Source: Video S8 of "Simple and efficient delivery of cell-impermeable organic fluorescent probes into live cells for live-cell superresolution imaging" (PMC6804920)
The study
The authors test peptide vehicles, including one they designed called PV-1, as a means of getting organic fluorescent probes that do not cross the cell membrane into live cultured cells, for use in superresolution imaging.

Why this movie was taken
It is part of the dual-colour live-cell imaging of two organelles together. Live human U-2 OS cells expressing SNAP-Sec61β, which marks the endoplasmic reticulum (ER), were incubated for 1 h with PV-1 (4 μM), SNAP-Alexa 488 (5 μM, binds the SNAP tag) and Morph-Alexa 647 (3 μM, a lysosome probe), then imaged by structured illumination microscopy (SIM). Green should be the ER and magenta the lysosomes; the colours are inferred from the dyes. Single panel. The printed clock, read as min:s, runs from 00:00 to 02:48 over 22 frames, about 8 s apart; "5 frames/s" appears to be playback speed. The scale bar is unlabelled; it is 2 μm in the matching figure panel, so probably 2 μm here.

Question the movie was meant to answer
How do the ER and lysosomes behave over a few minutes in a live cell, and how, if at all, do they relate to each other?

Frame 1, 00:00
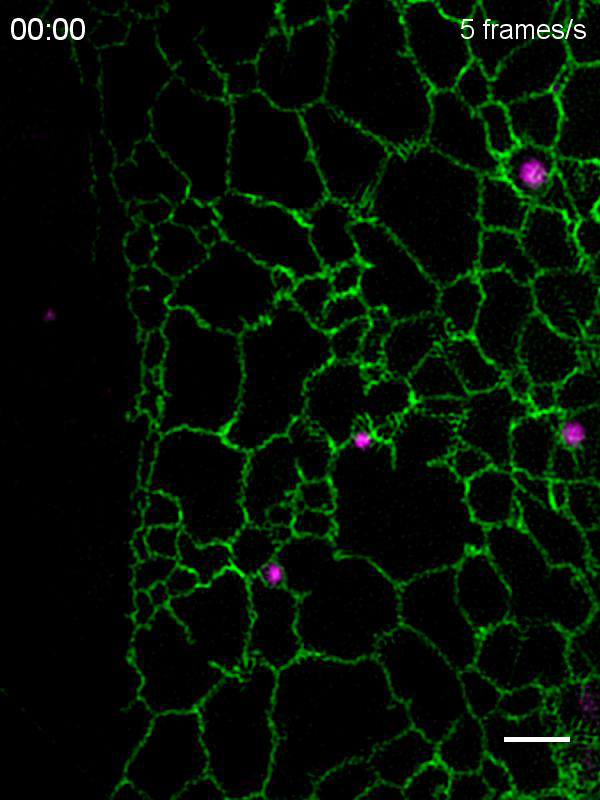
The peripheral ER of this living U-2 OS cell is a continuous membrane system of narrow tubules joined mostly at three-way junctions, marked here by SNAP-Sec61β. From other work, such networks are shaped by reticulons and REEPs, fused by atlastins, and remodelled as tubules grow along microtubules with motors, ride on moving organelles, or slide and retract. Lysosomes, marked by Morph-Alexa 647 (its morpholine group probably favours their acidic lumen), also travel on microtubules and form contact sites with ER, where lipids and calcium can be exchanged. The movie asks whether the two move independently or together.

At this moment the ER forms an open mesh, with finer polygons and thinner tubules toward the cell margin and a denser mesh deeper in the cell. A few tubules end freely inside polygons, probably caught growing or retracting. Hatched, frayed stretches suggest tubules that moved during the SIM exposures. Of the few lysosomes, roughly 0.5–1 µm across if the bar is 2 μm, two smaller ones sit against tubules or junctions and the largest lies within a close ring of ER. One faint spot lies beyond the visible network. Proximity in a single frame cannot establish tethering; shared movement would be stronger evidence.

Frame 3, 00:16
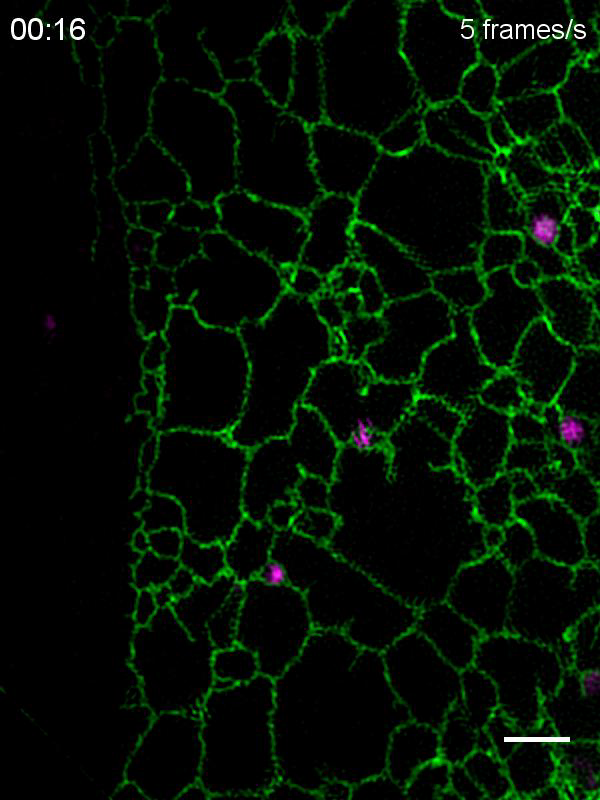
The ER rearranges its tubules within seconds while three of the four prominent lysosomes hardly travel, so ER remodelling here does not require a lysosome on the move. Deeper in the cell, junctions slide, some neighbouring polygons merge as the tubules between them are lost or slide away, and a frayed cluster in the lower part of the network resolves into a small closed loop, probably by tubule fusion. The mesh along the cell margin mostly keeps its layout.

The largest lysosome is the exception, moving about 1.7 µm in 16 s if the bar is 2 μm. That net speed, near 0.1 µm/s, is below typical uninterrupted motor runs, so it probably pauses or meets resistance. ER tubules around it reorganise and still enclose it at its new position, consistent with contact, but also with passage through a dense mesh. Two smaller lysosomes stay beside ER tubules; one appears streaked, suggesting jitter during the exposure. This could reflect ER tethering or microtubule docking.

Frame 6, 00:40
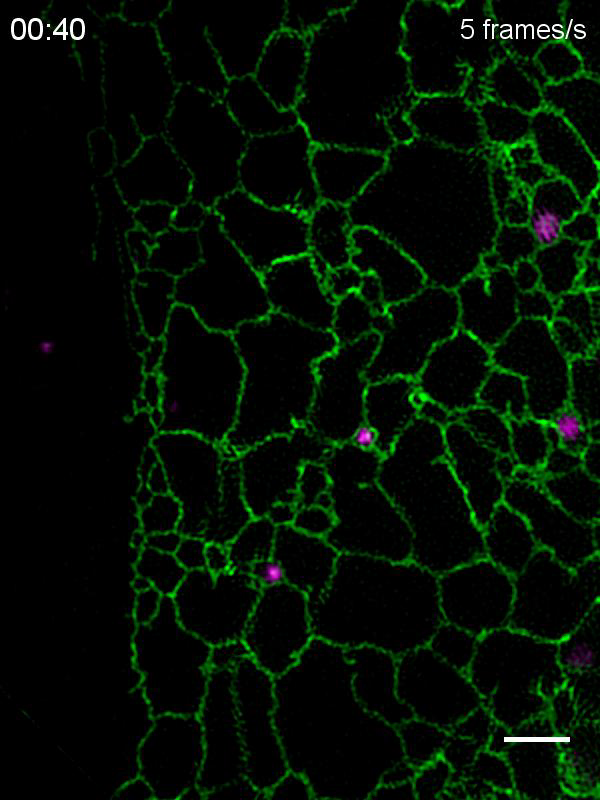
The ER divides its largest open polygon by extending a new tubule, probably pulled along a microtubule by a motor or a growing tip. A free end hanging into this polygon at 00:16 is replaced by 00:24 by a long, nearly straight tubule reaching the far side. If it grew from that end, it advanced about 4 µm in 8 s, at least 0.5 µm/s if the bar is 2 μm, and no labelled lysosome is caught at its tip. It then shifts and bends while the polygon's lower border slides inward, leaving smaller compartments by 00:40.

The previously streaked lysosome stays almost in place, yet a nearby free ER end reaches it by 00:24 and a small ER loop then curls against it. That persistent association strengthens the case for contact, though a shared microtubule could position both.

The largest lysosome makes no further net progress but shuttles: it backs up about 0.6 µm by 00:32 and returns partway by 00:40, as opposing motors or a slack tether could produce. ER polygons rearrange around it, and it ends against one border of a loose polygon rather than in a tight cage.

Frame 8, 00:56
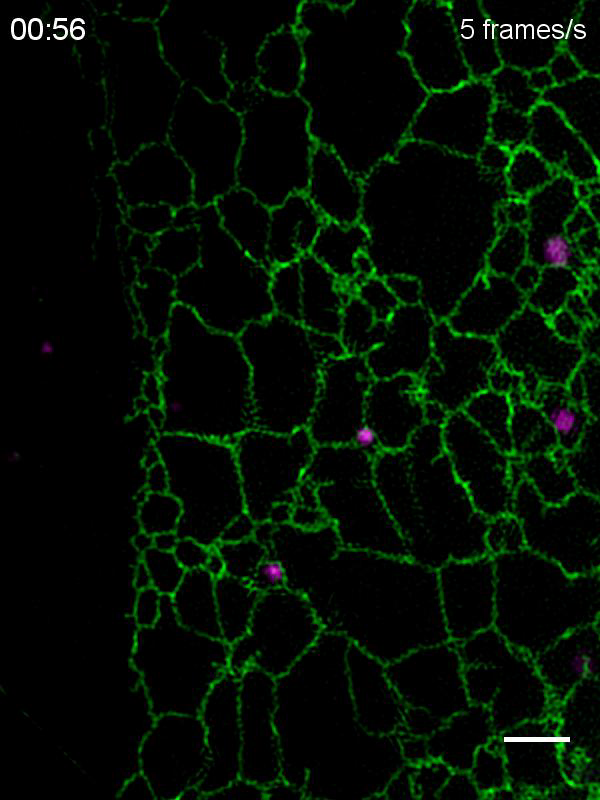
The ER keeps remodelling quickly around lysosomes that mostly stay put. Beside the lowest bright lysosome, a tubule that separated two polygons is gone by 00:48, so they merge into one large compartment. The arched tubule below the largest opening disappears or collapses into a cluster of small loops by 00:56, while a polygon nearby gains a new cross-tubule. Gain and loss together suggest turnover, probably tubule growth and fusion balanced against junction sliding and retraction.

The small lysosome at mid-network hardly moves although the ER loop against it disappears. It still sits where tubules meet, so association with the junction outlasts that loop; ER anchoring or a shared microtubule remains possible.

The largest lysosome barely shifts until 00:48, then moves about 0.6 µm in 8 s (if the bar is 2 μm), supporting the run-and-pause reading. It draws out no visible tubule behind it, so this step gives no sign of the ER hitchhiking.

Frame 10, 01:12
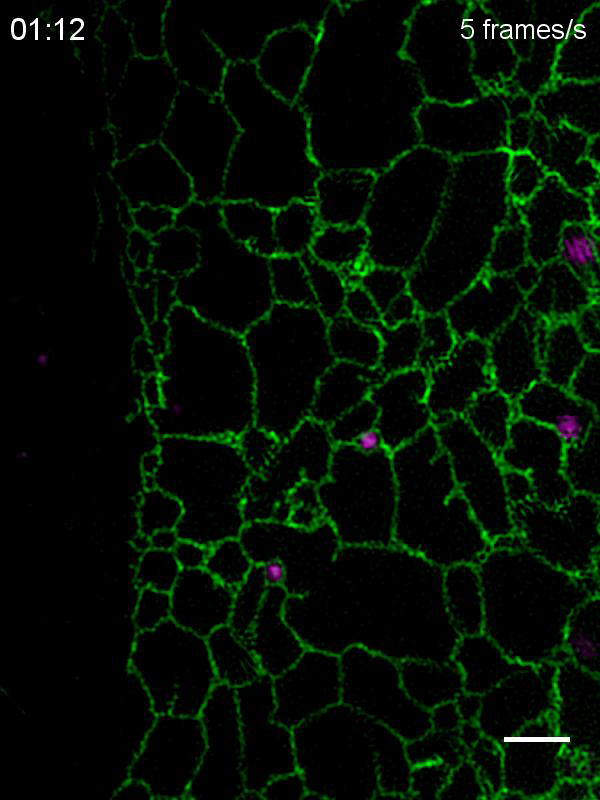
The ER again divides a wide polygon, with no labelled lysosome seen at the new tubule. The large upper opening is still undivided at 01:04, but by 01:12 a nearly straight tubule about 3.9 µm long (if the bar is 2 μm) spans it. Growth from one end would need at least 0.5 µm/s. That is a floor set by the 8 s between images: growing ER tips in COS-7 cells average about 1 µm/s (PMC11494354), so a tip, or a lysosome leading it, could cross and go unseen. A tubule peeling off a border and sliding in is not excluded, and its hatched look suggests it was still moving during the exposure.

The largest lysosome pauses until 01:04, then shifts about 0.7 µm, again run-and-pause. An ER loop arcs against it during the pause and encloses it closely after the step, which fits contact maintained during movement but could also be fresh rearrangement.

The lowest bright lysosome stays in place as frayed ER beside it becomes a small loop around it. Another deep lysosome shifts only slightly, with a tubule reaching it in both later frames. So ER–lysosome association persists or re-forms as the surrounding mesh changes.

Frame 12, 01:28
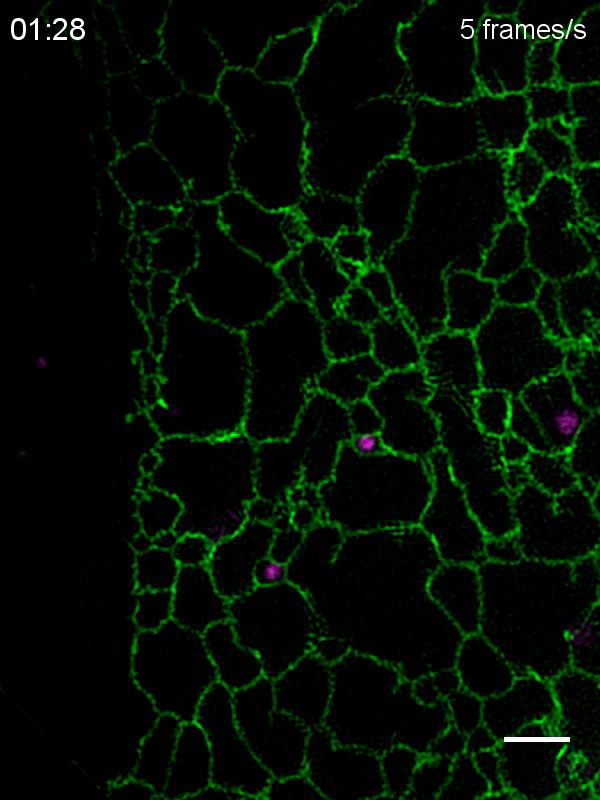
A small, faint lysosome gives the clearest sign so far of ER and lysosome moving together. At 01:20 it is smeared over nearly 4 µm beside the cell margin within one acquisition, so it was running fast, probably on a microtubule. New ER tubules, absent at 01:12 except for a short free end pointing the same way, lie along or close beside that path. By 01:28 a faint spot, probably the same lysosome, is about 4 µm farther into the network (near 0.5 µm/s or more, if the bar is 2 μm). The inner tubule has gone while the outer one remains. Hitchhiking then release fits, but the free end came first, so a shared microtubule also fits.

The largest lysosome also makes its fastest step yet, about 1.4 µm by 01:20 (0.18 µm/s net) toward the edge of the view, and by 01:28 has probably left it. Its ER loop does not persist there; a wider polygon takes the site.

The tubule across the upper opening drifts sideways about 1 µm in 16 s, probably by tension-driven junction sliding, and narrow polygons below the lowest lysosome merge. That lysosome keeps its ER ring, the mid-network one its junction, while the remaining deep one now lies mostly inside a polygon: close ER all around is not needed to hold it.

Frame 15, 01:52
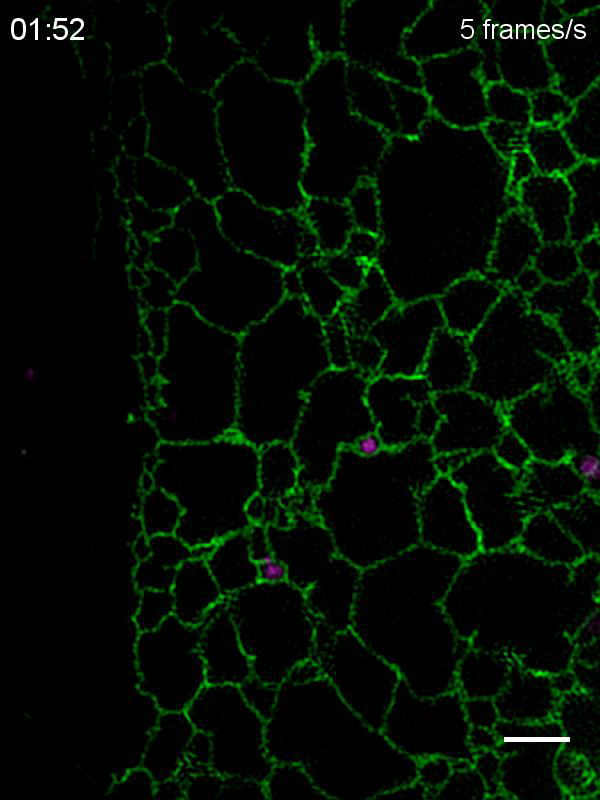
The fast small lysosome slows and meets the lowest parked one. If it is the same faint spot, it moves about 0.5 µm by 01:36 and 1.4 µm by 01:44 (if the bar is 2 μm), and by 01:52 abuts the parked lysosome at its ER ring. A shared microtubule or ER site could bring them together; touching cannot be told from fusion here. The parked lysosome stays put while its ring reshapes.

The last deep lysosome shifts about 0.3 µm by 01:36, streaked as if moving, holds until 01:44, then travels about 1.3 µm in 8 s and ends against an ER tubule. A motor probably re-engaged; whether the ER stopped it is unknown.

The ER meanwhile undoes the partition across its upper opening. It frays by 01:36, moves sideways as a kinked tubule by 01:44, and by 01:52 lies along the border beside small polygons, leaving the opening undivided. This looks like junction sliding driven by membrane tension. Right of the lowest lysosome, the ER does the reverse: free ends and frayed tubules give way to a continuous partition, with no lysosome seen leading.

The small polygon above the mid-network lysosome collapses to one tubule by 01:36, and an ER ring closely surrounds that lysosome, so their association outlasts the surrounding layout.

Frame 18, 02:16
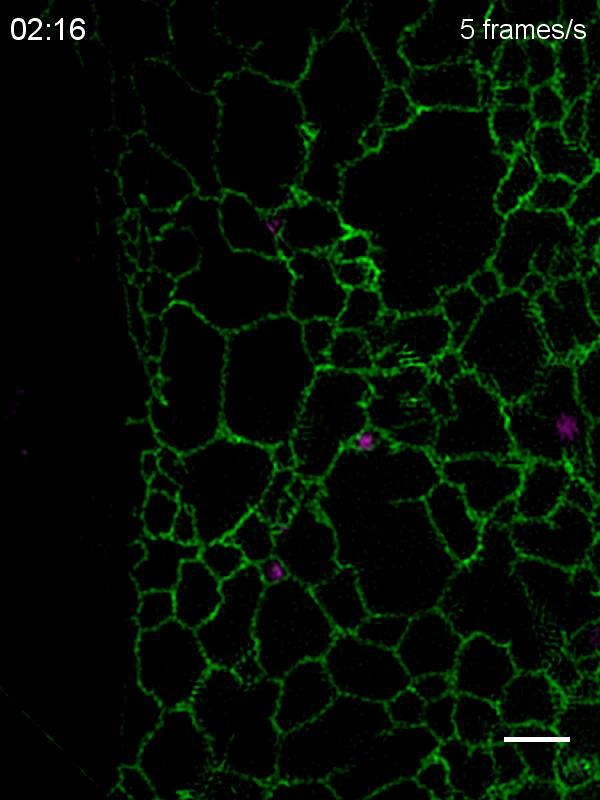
A faint lysosome in the upper network gives an ambiguous case of ER and lysosome moving together. At 02:00 the small visitor beside the lowest lysosome streaks away over about 2 µm, and at 02:08 a faint streak lies about 7 µm farther up; if it is the same lysosome, it ran near 0.9 µm/s (if the bar is 2 μm). By 02:16 the upper spot is about 1.6 µm on. An ER tubule now lies along its path, separating two polygons. Part of that tubule already hung from the border ahead of the lysosome at 02:08, so growth to meet it, or along the same microtubule, fits at least as well as pulling.

The deep lysosome leaves its tubule, moves about 1.1 µm by 02:08, then parks inside a polygon with no visible tubule trailing, so that contact did not hold it. The mid-network lysosome shifts about 0.4 µm and returns, but its ER junction moves only about 0.1 µm: the lysosome shifts within its ER ring rather than carrying the ER with it. The lowest stays put while its ring reshapes.

Meanwhile the ER loses a long partition below the mid-network lysosome, merging two wide polygons and leaving a free end, while new cross-tubules divide the mesh farther below: continued turnover.

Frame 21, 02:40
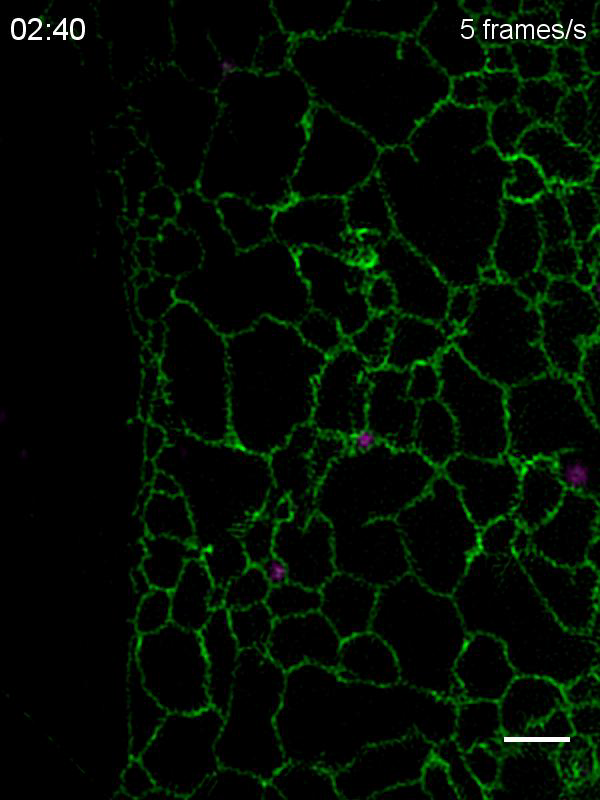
The ER–lysosome pair that might have been moving jointly comes apart. The upper lysosome (if it is the same faint spot throughout) runs about 3 µm by 02:24, stopping beside an ER node that was already there, and nearly 4 µm more by 02:32, then backs up about 1 µm. At 0.4–0.5 µm/s with a reversal, it is probably motor-driven on microtubules. A partition remains near its old site, so the lysosome may have left that tubule behind, or never drawn it out.

The deep lysosome also restarts, jumping about 2.4 µm by 02:24 before drifting back to park beside an ER tubule. A lysosome shows at the edge of the view from 02:24, where the largest one had left, and may be that one returning. The mid-network and lowest lysosomes keep their junction and ring.

The ER meanwhile spans its largest opening between 02:24 and 02:32 with a tubule about 4 µm long, by growth or sliding, with no labelled lysosome caught leading it. By 02:40 it has begun to shift and merge with a neighbouring tubule. Nearby small loops collapse into a compact knot, probably by junction sliding.

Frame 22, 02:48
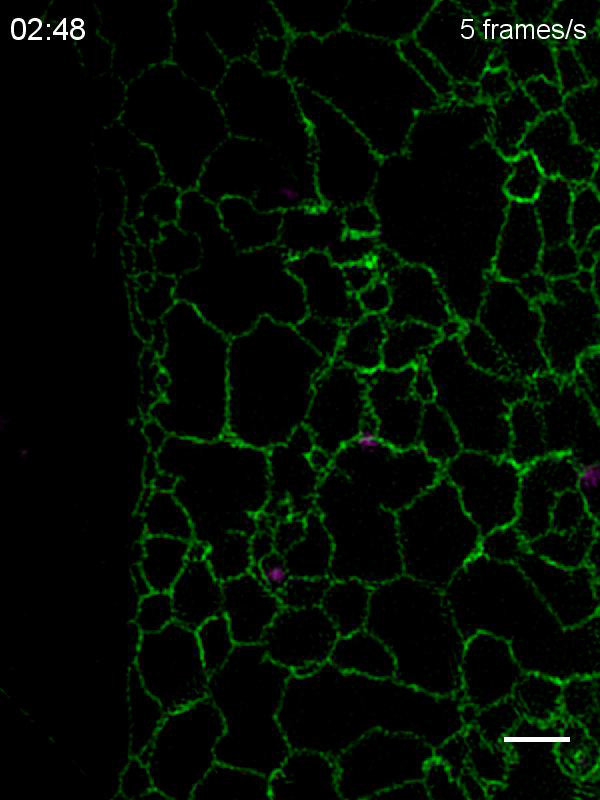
The ER gives one more hint of being pulled by a lysosome as the movie ends. The fast upper lysosome, if it is the same faint spot, runs about 4.2 µm in 8 s (if the bar is 2 μm), about 0.5 µm/s, back down into the polygon beside its earlier stop. There, a new tubule branches from the polygon's border, which is now kinked inward at the branch as if under tension. The tubule fades to a barely detectable trace before reaching the lysosome, and a faint spur already stood near the branch point at 02:40, so hitchhiking and independent growth both remain possible.

The ER again undoes a partition: the tubule across the largest opening is swept aside into its border, leaving the opening wide, probably by junction sliding under tension. The nearby knot opens into separate small loops, so its compaction was reversible.

The mid-network and lowest lysosomes keep their ER contacts, while the deep one drifts about 0.4 µm and a small ER loop appears beside it. Overall, parked lysosomes can keep ER contact for minutes while moving ones mostly trade it; most ER remodelling shows no lysosome leading, but brief passages could fall between frames.

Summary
The peripheral ER of this U-2 OS cell is a tubular network whose layout changes through growth, sliding, fusion and loss of tubules. New partitions crossed wide polygons by 00:24, 01:12 and 02:32; if they grew from one end, they advanced at 0.5 µm/s or more, a floor set by the 8 s interval (growing tips in COS-7 cells average about 1 µm/s, PMC11494354). The last two were then swept into a border, by 01:52 and 02:48, and other polygons merged (00:48, 01:28, 02:16), so the network stayed open but connected. Microtubules, motors and atlastin-mediated fusion, known from other work, probably drive this, but none is labelled.

Lysosomes behaved in two ways. The mid-network and lowest ones stayed beside ER junctions or rings throughout. Others ran and paused, as expected of motor transport. The largest moved in steps and left by 01:28; a lysosome reappeared at that edge by 02:24. The deep one moved intermittently from about 01:36. Small faint ones, possibly one lysosome, ran fast at 01:20, met the lowest parked lysosome by 01:52, and ran and reversed in the upper network from 02:08. Distances and speeds assume a 2 μm bar.

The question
Partly answered. The ER remodels within seconds, mostly with no labelled lysosome seen leading, but a fast lysosome could pass between frames, so lysosome-driven growth is not excluded. The two parked lysosomes keep or regain ER contact from 00:00 to 02:48 while surrounding polygons change. That persistence is the best sign of association; when the mid-network lysosome shifted and returned by 02:16, its junction barely moved. Moving lysosomes mostly exchange contacts: the largest left its enclosure by 01:28, and the deep one left a tubule by 02:08. Pulling is suggested most clearly at 01:20, when new tubules lined a running lysosome's path and one was gone by 01:28, and weakly at 02:16 and 02:48. In other work, 30–50% of ER extensions are attributed to late endosomes or lysosomes (reviewed in PMC8472773). With 8 s between frames, few lysosomes and no microtubule or tether marker, the movie cannot separate tethering from shared tracks or crowding.

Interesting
1. The ER along the cell margin, including one large polygon just inside it, keeps its layout longer than deeper polygons do. Stable microtubules or adhesion to the plasma membrane could hold it. The difference is fairly clear here, its cause unknown. Label acetylated tubulin and ER–plasma membrane contacts, then disrupt each.

2. The two parked lysosomes end within about 0.2 µm of where they began, although their ER loops come and go and a small lysosome visits one of them. Their anchor may therefore be a microtubule or actin, with ER repeatedly re-engaging. Confidence in the parking is high, in the anchor low. Depolymerise microtubules or actin, or deplete tethers such as VAPs, and measure drift and contact lifetime.

3. Nearly straight tubules repeatedly span wide openings without a visible lysosome, and two were later swept aside. Growing microtubule tips, motors or unseen organelles could pull them, and membrane tension could remove them. Confidence is moderate, since sliding remains possible and both probe and frame rate may miss organelles. Image ER with EB1, microtubules and endosomes or mitochondria at subsecond intervals, and inhibit kinesin-1.

